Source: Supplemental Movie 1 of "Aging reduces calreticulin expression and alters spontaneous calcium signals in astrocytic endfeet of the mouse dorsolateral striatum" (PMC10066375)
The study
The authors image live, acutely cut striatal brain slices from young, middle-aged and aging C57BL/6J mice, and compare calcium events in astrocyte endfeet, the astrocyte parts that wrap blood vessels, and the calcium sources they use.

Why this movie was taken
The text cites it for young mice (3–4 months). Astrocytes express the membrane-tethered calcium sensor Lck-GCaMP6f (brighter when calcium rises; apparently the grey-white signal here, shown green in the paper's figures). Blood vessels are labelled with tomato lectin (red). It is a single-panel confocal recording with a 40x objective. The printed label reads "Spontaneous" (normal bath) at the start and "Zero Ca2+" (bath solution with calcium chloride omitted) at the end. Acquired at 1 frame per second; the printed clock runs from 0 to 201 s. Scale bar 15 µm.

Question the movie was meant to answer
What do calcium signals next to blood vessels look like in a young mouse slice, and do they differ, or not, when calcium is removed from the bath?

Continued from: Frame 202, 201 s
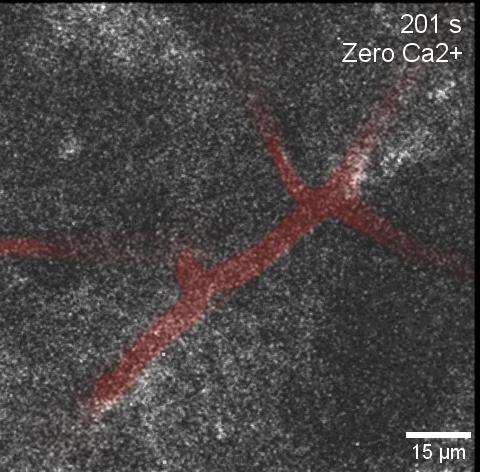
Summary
Striatal astrocytes wrap this branching microvessel with endfeet and send fine processes into the surrounding neuropil. Lck-GCaMP6f shows calcium rising in separate compartments, probably by local release or entry, then clearing through pumps and exchangers.

In normal bath, the lower-trunk endfoot is already in a large transient at 0 s and clears by about 14-15 s. Endfeet around the upper junction then fire in sequence: one upper branch at 19-29 s, the junction at 25-36 s and the third branch at 29-41 s. The upper branch and third branch repeat this order at 86-93 and 90-100 s. An endfoot near the side-branch junction is active from 66 to about 80 s. One nearby process holds high calcium for about 36 s, until 94 s.

A second recording begins under the zero-calcium label at 101 s. A process beyond the side branch is already active; the endfoot around that branch rises at 102 s, saturates by 103 s and clears by about 114 s. The trunk-end endfoot fires at 120-127 s, the lower-trunk endfoot at 129-133 s and modestly at 181-191 s, the junction at 127-136 s, the third branch at 139-152 s and the upper branch at 162-170 s. Local process events continue to 201 s. The lectin outline is a still overlay, so vessel width is not recorded.

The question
The movie answers this partly. Young perivascular calcium signals are endfoot transients lasting several seconds, alongside smaller, independently timed process events, and both kinds occur with bath calcium and without it. The best evidence comes from unsaturated endfoot territories that fire under both labels. The upper branch peaks at about a 50% rise in normal bath and 47% in zero calcium, the third branch at 34-35% and 35%, the junction at 64% and 58%, with durations at half height of about 8-13 s in both. Large events at two different sites last 8 s (normal) and 9 s (zero calcium) at half height. Bath calcium is therefore not obviously required, and internal stores probably supply much of the signal. The share of perivascular area active at any time is 5.6% in normal bath and 4.0% without calcium, and in neuropil 3.6% and 2.4%. A few large events dominate these values, and the background also dims by about 4%, so they neither show nor exclude a modest fall. With one field, a cut between recordings and possible residual calcium, the movie cannot show that rate is unchanged, or identify the store.

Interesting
1. Endfoot calcium seems to travel along the vessel around the upper junction, at about 2 µm per second in the clearest case, and in a similar order twice in normal bath. A third sequence, in zero calcium, starts on the other upper branch, and the upper-branch event at 162 s does not pass on. Relay through endfoot gap junctions (PMC8692511) or spread within one branching endfoot are both possible. Confidence is moderate for the order, low for the cause. Sparse multicolour astrocyte labelling with gap-junction block could test this.

2. Processes and endfeet couple unreliably. The region beyond the side branch is active at 38-50, 76-92, 101-111 and 156-166 s, but the side-branch endfoot responds only to the third. At 160-163 s another endfoot, on the upper branch, follows instead. Coupling may depend on messenger supply or store refilling. Confidence is moderate for the failures, low for cause. Faster imaging with IP3 uncaging in one process, with and without store depletion, could test this.

3. Calcium fills an endfoot but largely stops at limits: the 102-107 s event barely enters the lower trunk wall. These may be borders between endfeet, or places where release fails. In other work endfoot transients are mostly confined to individual endfeet (PMC9650392). Confidence is moderate.

4. A distant neuropil site is bright at 8-21 s and again, within about 5 µm, from 101 s to about 160 s, with another rise at 200 s. It may be a recurrent release site; mitochondrial release is one known source of spontaneous microdomain events (PMC8533159). Confidence is moderate for recurrence, low for cause. Mitochondrial labelling and tetrodotoxin could test these.

